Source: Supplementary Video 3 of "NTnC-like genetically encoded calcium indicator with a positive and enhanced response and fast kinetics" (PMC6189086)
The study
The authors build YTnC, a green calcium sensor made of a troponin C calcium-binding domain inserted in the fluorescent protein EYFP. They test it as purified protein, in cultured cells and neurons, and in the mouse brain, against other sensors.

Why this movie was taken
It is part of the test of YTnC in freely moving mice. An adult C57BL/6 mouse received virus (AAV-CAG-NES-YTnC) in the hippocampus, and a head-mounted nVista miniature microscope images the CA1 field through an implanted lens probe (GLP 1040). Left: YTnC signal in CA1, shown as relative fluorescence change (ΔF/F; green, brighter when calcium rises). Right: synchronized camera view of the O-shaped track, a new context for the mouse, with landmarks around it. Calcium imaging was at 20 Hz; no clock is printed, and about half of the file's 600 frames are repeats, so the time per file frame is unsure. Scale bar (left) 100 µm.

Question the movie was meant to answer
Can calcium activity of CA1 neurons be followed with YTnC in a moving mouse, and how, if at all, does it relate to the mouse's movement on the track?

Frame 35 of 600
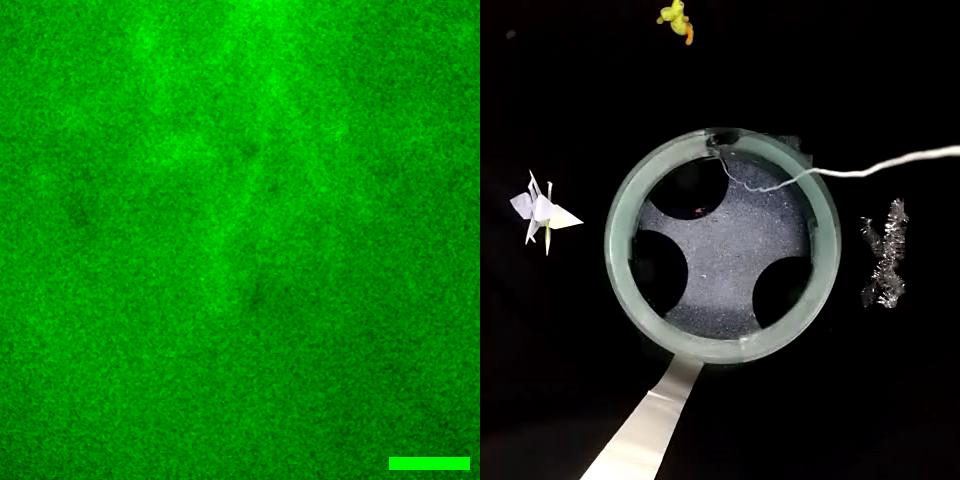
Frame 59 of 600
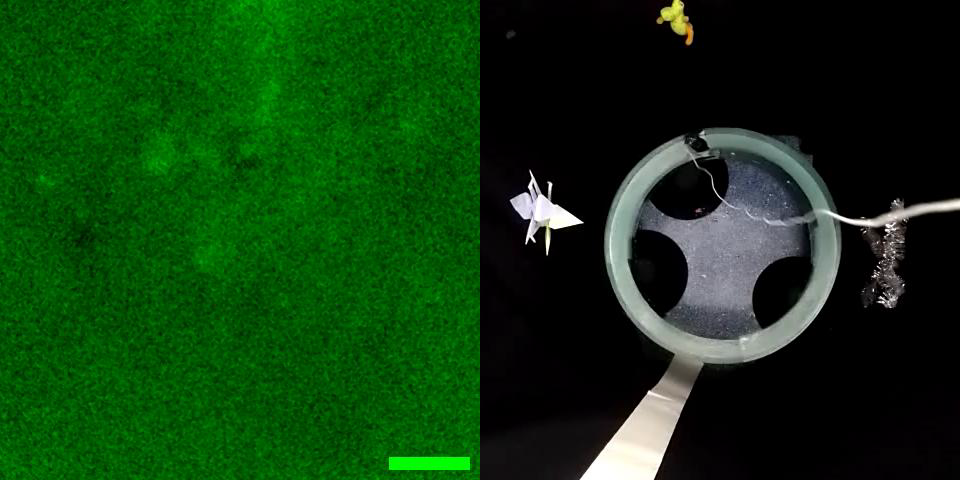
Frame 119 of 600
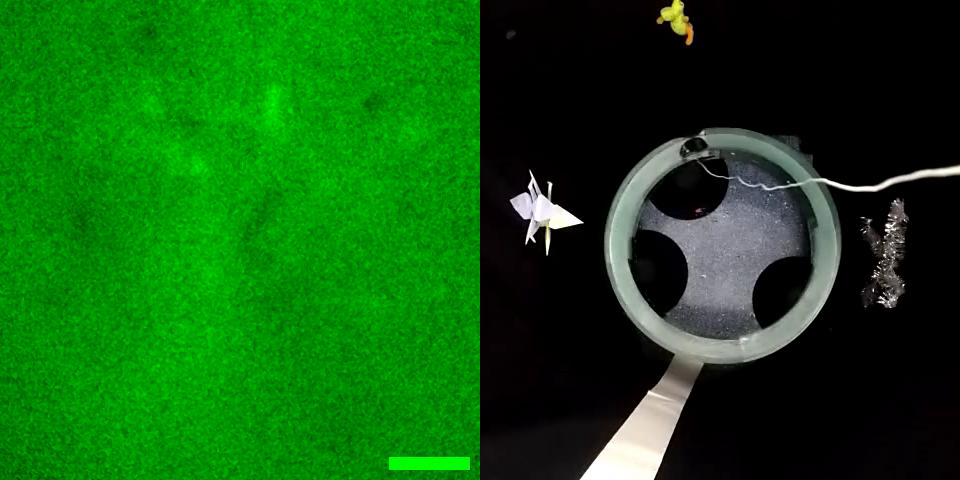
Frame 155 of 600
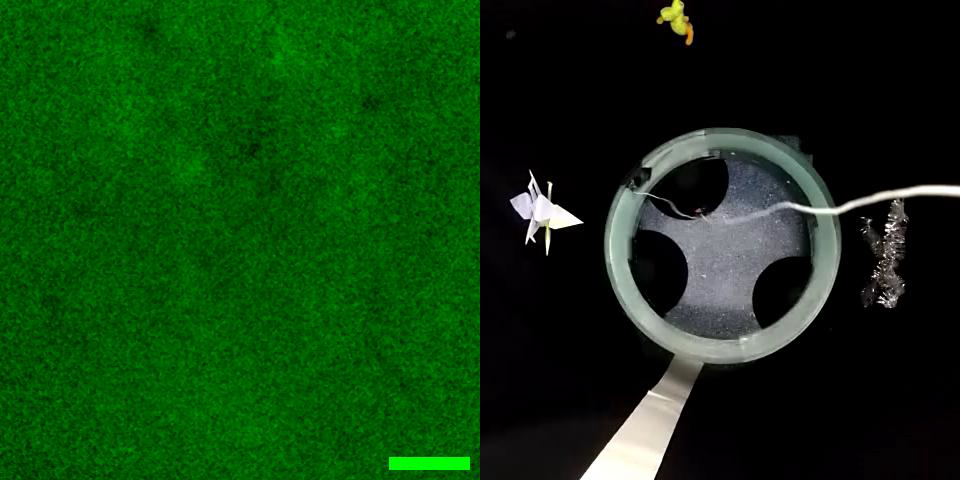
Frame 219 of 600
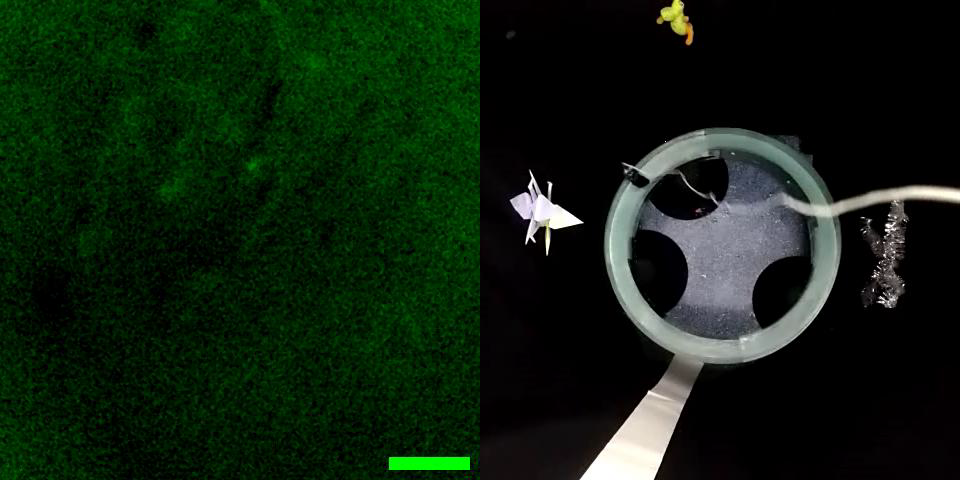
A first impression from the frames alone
The vessel tree flips from bright to dark between haze crests. Seen: the trunk and branches are brighter than their surroundings at the early haze crest (18-52), and a trunk segment is an elongated bright patch at 119-120. A segment at about the same place is dark at 188-219 and 274, and conspicuously dark at 325, when the field is at its brightest. An oblique streak along or beside the early bright branch is dark at 423, 530 and 564. Inference: vessel contrast is not a fixed function of the haze. The early crest comes while the mouse barely travels and the 325 crest comes with walking. Constriction or blood loss in the first, and dilation with more haemoglobin absorption in the second, would give opposite signs. Astrocyte endfoot calcium, or focus moving to either side of the vessel, could also invert it. This would split the haze into at least two kinds of event that a single field average hides.

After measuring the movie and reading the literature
Vessel-like tree brightens; flip at crests not shown
In one mouse a branching, vessel-like pattern in the hippocampus brightens during two early rises of background glow, but at none of ten rises does it turn clearly dark, and the dark pieces the first reader named mostly lie beside the bright branches.

What could not be tested comes first. The movie offers no baseline image, vessel label, second wavelength or focus record, so the cause of any contrast change stays open. It is one movie of one mouse.

Seen: a branching tree near the centre of the CA1 field brightens with the haze at frames 15-62 and again, fainter, around 118-150. All three measured segments are bright in 5 of 5 frames checked. Its shape and width suggest vessels; that is inferred.

The reader's dark form is real but mostly not the same structure. In the four trunk frames named as dark, the trunk ridge is not dark beyond noise (0 of 4). Below the fork the dark strip lies 10-18 µm to the right of the bright ridge in 4 of 6 frames; the oblique streak is displaced in 2 of 3. Yet darkness also occurs on the ridge itself: the trunk at 423, 530 and 564, the oblique branch at 188. So the same place can turn dark over the movie.

It does not flip between haze crests. Over ten crests the tree gains brightness from the preceding trough in 7, and no crest shows a dark tree beyond the null. The crest at 388 goes slightly the other way, within the null. At the brightest, 327, the branches rise from the preceding trough while the trunk hardly changes; against the next trough the gain is small.

Lateral image motion contributes: the tree shares its leading fast component with the field margins (r=0.98), and the strip changes between frames with opposite motion. Removing it leaves about half or more of the strip in the motion-prone dark frames, and nearly all at 325. I therefore no longer call the finding an artefact. Division by the time-averaged baseline could make a dim tree look bright under haze: bright runs have high haze in 9 of 10 cases, and dark runs never exceed 110. But 6 of 14 dark runs have haze above the median, and tree brightness per unit haze falls to about zero by 388, so this is incomplete. Slow drift, focus or vessel change must add something.

A vessel-shaped brightening around movement is already described in cortex with plain GFP and read as possible constriction (PMC12119086). New here is only one CA1 miniscope example. Figure 6 and the supplement text do not report it; supplementary images could not be opened. The idea that contrast is not fixed by haze survives; the vascular inversion does not.

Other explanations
Vessel constriction making the tree bright (0.2): FOR, PMC12119086 describes vessel-like patterns of increased fluorescence at locomotion onset, consistent with constriction; the early crests accompany travel. AGAINST/untested, different area and method, no diameter here. The further claim of dilation at 325 (0.05): the tree does not fall relative to the preceding trough, and the mouse travels at both crests (39 degrees in frames 1-60; mean 0.58 versus 1.05 degrees per frame).
Focus change (0.15 as main cause of the changing tree contrast): FOR, lateral registration cannot correct it and the motion-resistant strip fits it. Untested.
Haze of different depth (0.25 for unequal crests): FOR, slope changes. AGAINST, lateral haze maps are alike (crest 1 versus 3 r=0.96, versus 4 r=0.83). 
Neurite or endfoot calcium (0.1): trunk half-width about 20 µm and branches about 11 µm suggest vessels, but one-photon blur prevents exclusion. 
Noise or clipping as cause of the bright tree: rejected. Chances overlap.

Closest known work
PMC12119086 (opened in part), nearest: in two-photon GFP imaging of mouse cortex, locomotion onset sometimes gives fluorescence-change patterns that look like vessels just above the imaging plane, consistent with constriction; vessels can dilate or contract by area and stimulus. Same: vessel-shaped brightening around movement. Differs: calcium-independent GFP, cortex, head-fixed. What is left as new: one example in CA1 through a miniscope, with contrast that changes across haze crests.
PMC9265215 (opened in part): residual motion in head-mounted one-photon imaging creates false transients; vessels are stable template features. No sign change.
PMC8160329 and PMC7318612 (abstract openings only): hippocampal neurovascular coupling; z-motion correction using vessels. PMC12219470 (searched, no match).

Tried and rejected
My first label of "artefact" was withdrawn: motion regression halves the strip at best and leaves it at 325. Also dropped: "dark frames are simply low-haze frames" (6 of 14 dark runs above median haze). Inversion at crests: 0 of 10 beyond null. Display clipping and repeated frames: not the cause. Derivative templates: poor fit outside crest 1, not relied on. Still-versus-walking split: the four largest crests coincide with travel.

